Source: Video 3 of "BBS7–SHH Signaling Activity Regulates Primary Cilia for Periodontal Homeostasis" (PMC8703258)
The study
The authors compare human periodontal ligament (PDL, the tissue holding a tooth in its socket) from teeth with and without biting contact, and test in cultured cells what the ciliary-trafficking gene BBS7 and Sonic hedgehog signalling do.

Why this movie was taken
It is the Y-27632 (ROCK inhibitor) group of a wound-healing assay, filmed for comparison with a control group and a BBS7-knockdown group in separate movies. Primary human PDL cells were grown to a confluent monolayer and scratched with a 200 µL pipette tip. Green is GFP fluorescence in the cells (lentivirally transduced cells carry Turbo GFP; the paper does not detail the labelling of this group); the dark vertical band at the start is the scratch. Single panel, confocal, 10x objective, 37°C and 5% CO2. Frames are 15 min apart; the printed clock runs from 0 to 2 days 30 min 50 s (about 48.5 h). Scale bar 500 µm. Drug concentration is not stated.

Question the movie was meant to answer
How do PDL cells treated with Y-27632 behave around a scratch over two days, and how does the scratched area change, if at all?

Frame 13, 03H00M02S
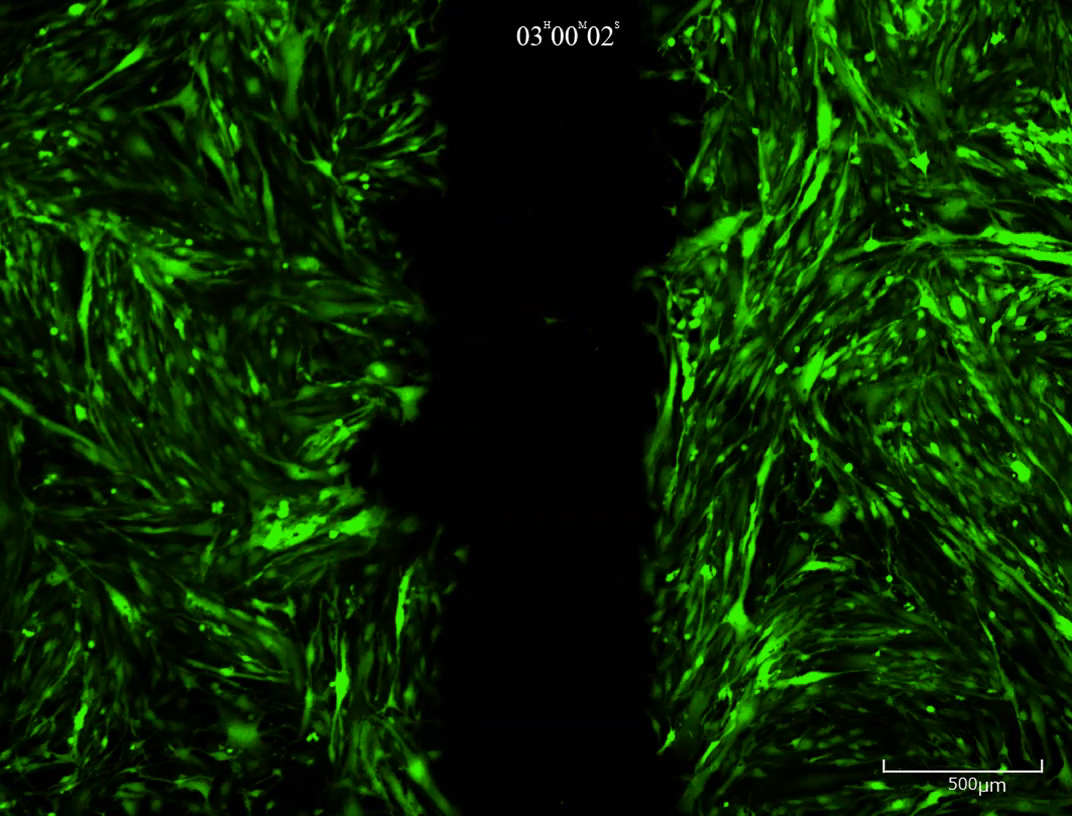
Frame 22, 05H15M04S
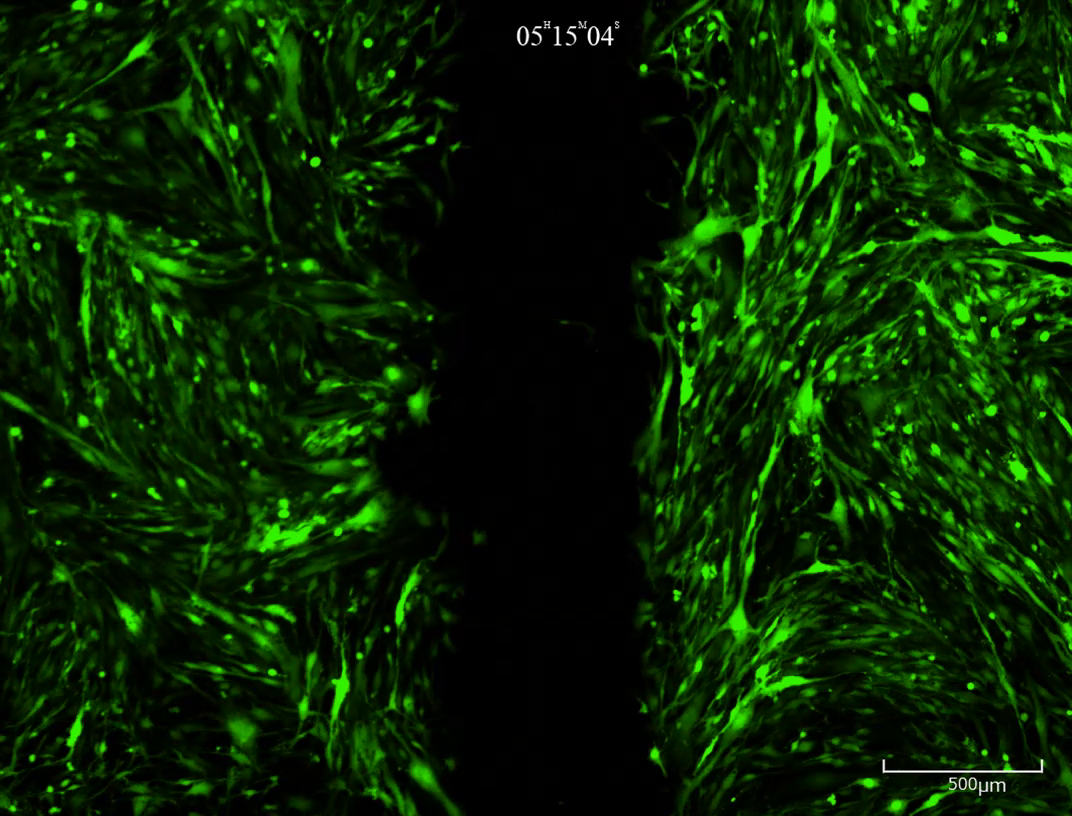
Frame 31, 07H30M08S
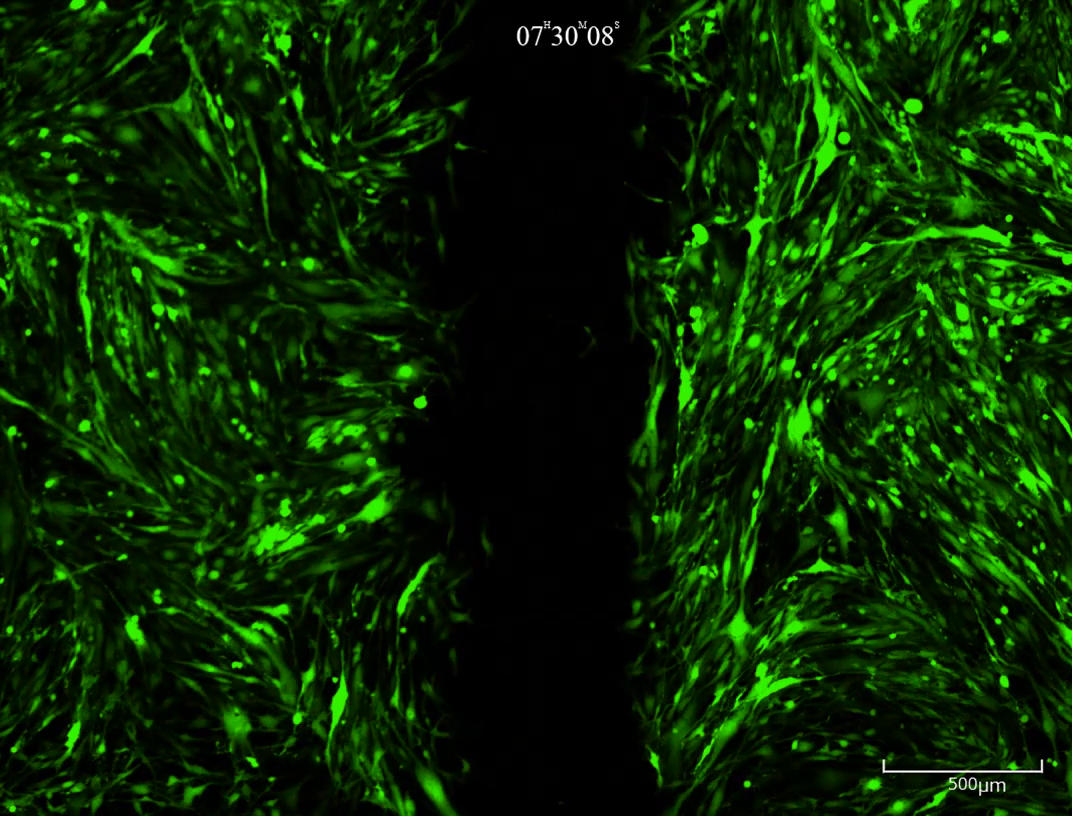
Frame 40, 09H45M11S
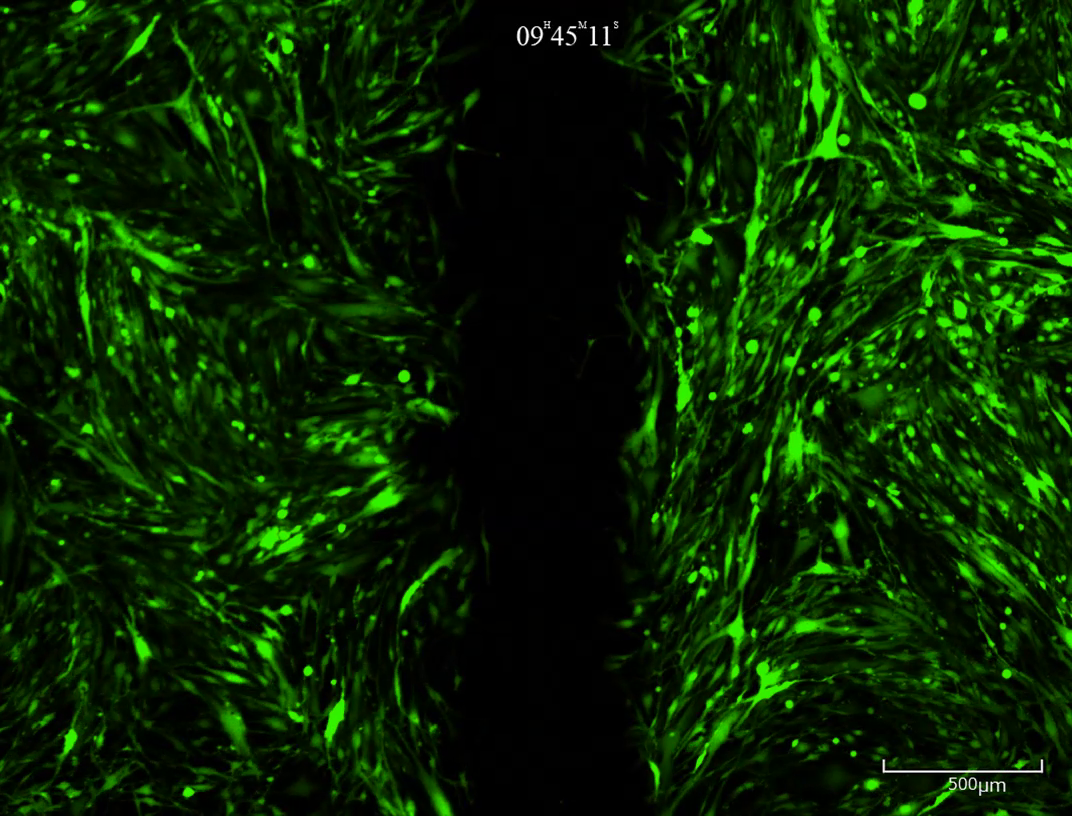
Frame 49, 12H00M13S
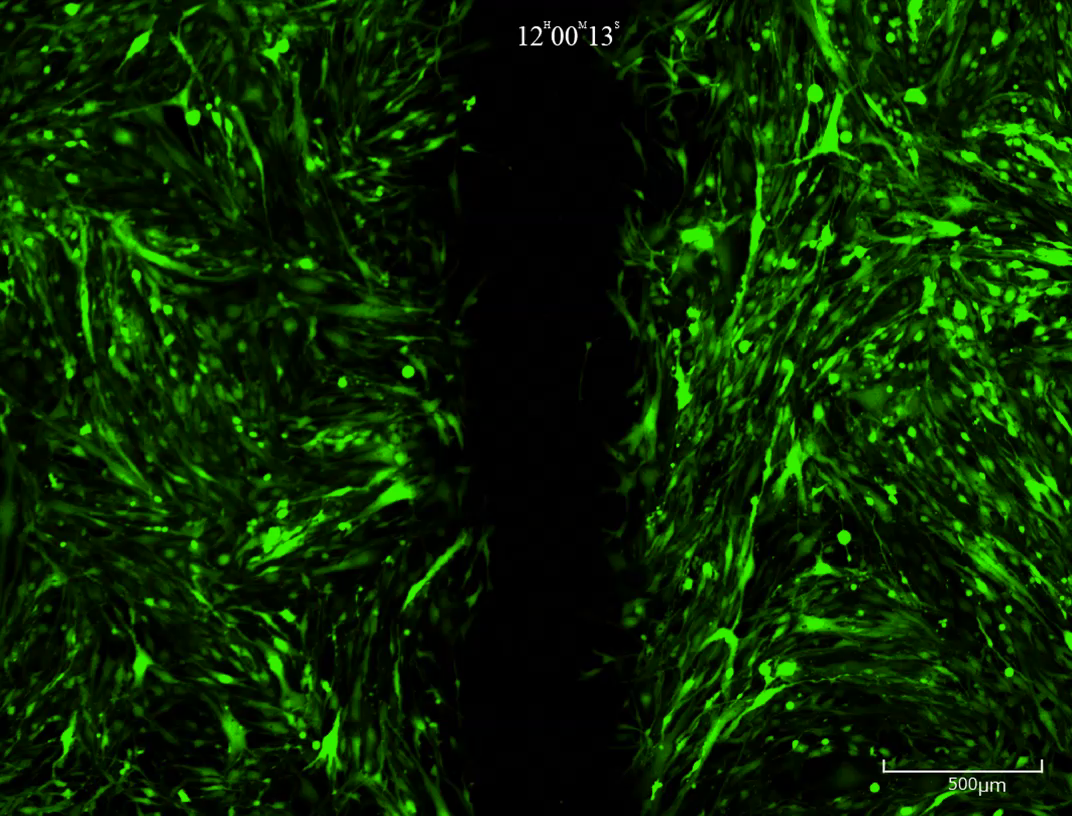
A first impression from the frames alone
Interior cell travels far, roughly parallel to the wound, before collapsing. Seen: across the close-ups this cell moves steadily along the wound axis, by my rough reading some 250 µm between about 3 h and 11-12 h, while bearing finger-like extensions. After collapsing near 13 h and re-spreading by about 19 h it stays close to where it stopped. The notes treat it only as a shape changer. Inference: it crawls through or over a confluent sheet about as fast as the whole gap closes, and not toward the gap, so low contractility may release some cells from crowding without giving them wound direction. Crawling on top of the sheet would explain the speed and brightness.

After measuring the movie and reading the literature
One cell crosses a crowded layer off-course
In a drug-treated layer of tooth-ligament cells, one bright cell half a millimetre from the wound moved about 300 µm in nine hours past mostly slow neighbours and not towards the wound, but interior cells that travel 150 µm or more also occur, at no clearly different rate, in the untreated and gene-knockdown movies.

The first reader noticed a bright cell deep in the right sheet of the Y-27632 movie that seemed to travel along the wound axis. It is real: one cell, one movie. Close-ups and a full-rate kymograph show a single continuous object. Between 3 and 12 h it moved 300 µm, almost straight, at 33 µm/h; from frame 2 to 52 it covered 407 µm, so it started earlier than noted. Only 65 µm of the 300 was towards the gap, which lay about 500 µm away. The gap narrowed at 23 µm/h over the first 12 h, about 12 per edge.

The surroundings mostly stayed put: 12 neighbours 40-100 µm from the path moved a median 25 µm, 20 further ones 16 µm. Against this, the only track within 40 µm moved 79 µm the same way, a faint parallel streak lies on the left, and the neighbour tracker misses fast cells, including this one. At 13 h the arms retracted, two pieces separated, and the body re-spread by about 19 h near where it stopped.

The proposed cause, low contractility freeing cells from crowding, needs more such cells under the drug. A tracker that recovers this cell finds interior movers of 150 µm or more in 7 of 356 drug tracks, 4 of 361 control and 8 of 223 knockdown tracks; neither difference is significant (p = 0.38 and 0.28), though counts are small and there is one movie each. Running along the gap is not a drug trait either (19/36, 16/41, 28/53). This cell is the longest interior mover found, against 215 µm in control and 244 µm in knockdown.

Interior movers generally follow the grain of the sheet: 88, 91 and 70% of samples lie within 30 degrees in drug, control and knockdown, with 33% expected by chance. This cell fits less well, 35-40 degrees off the earlier sheet in mid-path and within 27 degrees of the later one. I therefore favour ordinary single-cell migration loosely guided by alignment, as described for fibroblast layers (PMC10372565). Whether it crawled over its neighbours cannot be tested in one low-aperture plane with clipped brightness.

The paper already reports low directional persistence under Y-27632, and its ten plotted tracks stay near 150 µm. This cell is outside that range but does not overturn the group claim. Loss of contact inhibition when ROCK is blocked is also known (PMC4761371). What remains new is a single instance; its cause is untested.

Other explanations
1. Different cells brightening in turn: clipping could mask identity, but the kymograph is unbroken; 2%. 2. Patch flow or drift: 20 neighbours at 100-200 µm moved a median 16 µm and drift was a few px; for it, the single track within 40 µm moved 79 µm the same way and a parallel streak lies on the left; whole patch 3%, a cell with a companion 15%. 3. Crawling on top of neighbours: for, stationary bands remain along the path and it is bright; against or uninformative, single plane, 10x/0.25 objective, clipping; untestable here, about 50%. 4. ROCK inhibition releases cells from crowding: for, a published mechanism in collisions and the longest interior track; against, no detectable excess, 7/356 vs 4/361 and 8/223, and no preference for the gap axis under drug (19/36 interior movers vs 16/41 and 28/53); 12%. 5. Giant, multinucleate or different cell type: for, size; no nuclear marker; about 10%.

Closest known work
Nearest: PMC10372565 (opened in passages): 3T6 fibroblast monolayers on ridges with cells moving along the local axis in both senses without overall coherent direction, slowing as density rises; same alignment guidance, differs in cell type, ridges, no drug. PMC4761371 (opened in passages): when ROCK is blocked, protrusions fail to collapse on contact and contact inhibition of locomotion is lost; same proposed mechanism, but in collisions, not in a dense PDL sheet. PMC8703258 (source, opened in passages): same movie, low directional persistence; no long straight mover. PMC5661246 (opened in passages): 20 µM Y-27632 speeds PDL stem-cell scratch closure; same drug and tissue, opposite population effect, no interior tracking. PMC9888688 (abstract only): Y-27632 increases stellate-cell migration. Left as new: only this one instance, an interior PDL cell covering about 400 µm nearly straight under the drug.

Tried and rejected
Optical flow as neighbour test: failed the positive control (79 of 293 µm). Template tracker as population test: lost the target. First blob-tracking run gave no output; rewritten. First alignment check partly contaminated by the cell itself at its stopping place; repeated with frames before arrival and after departure, which gave looser agreement. My earlier reading that drug movers favour the gap axis and control movers do not was dropped: interior movers mainly along the gap are 19/36 drug, 16/41 control, 28/53 shBBS7. Tracks with steps over 30 µm (possible hops, e.g. shBBS7 295 µm) were excluded in a check. Speed equal to whole-gap closure is only approximate (33 vs 23 µm/h). HUVEC movies S4-S6 not opened: different assay.

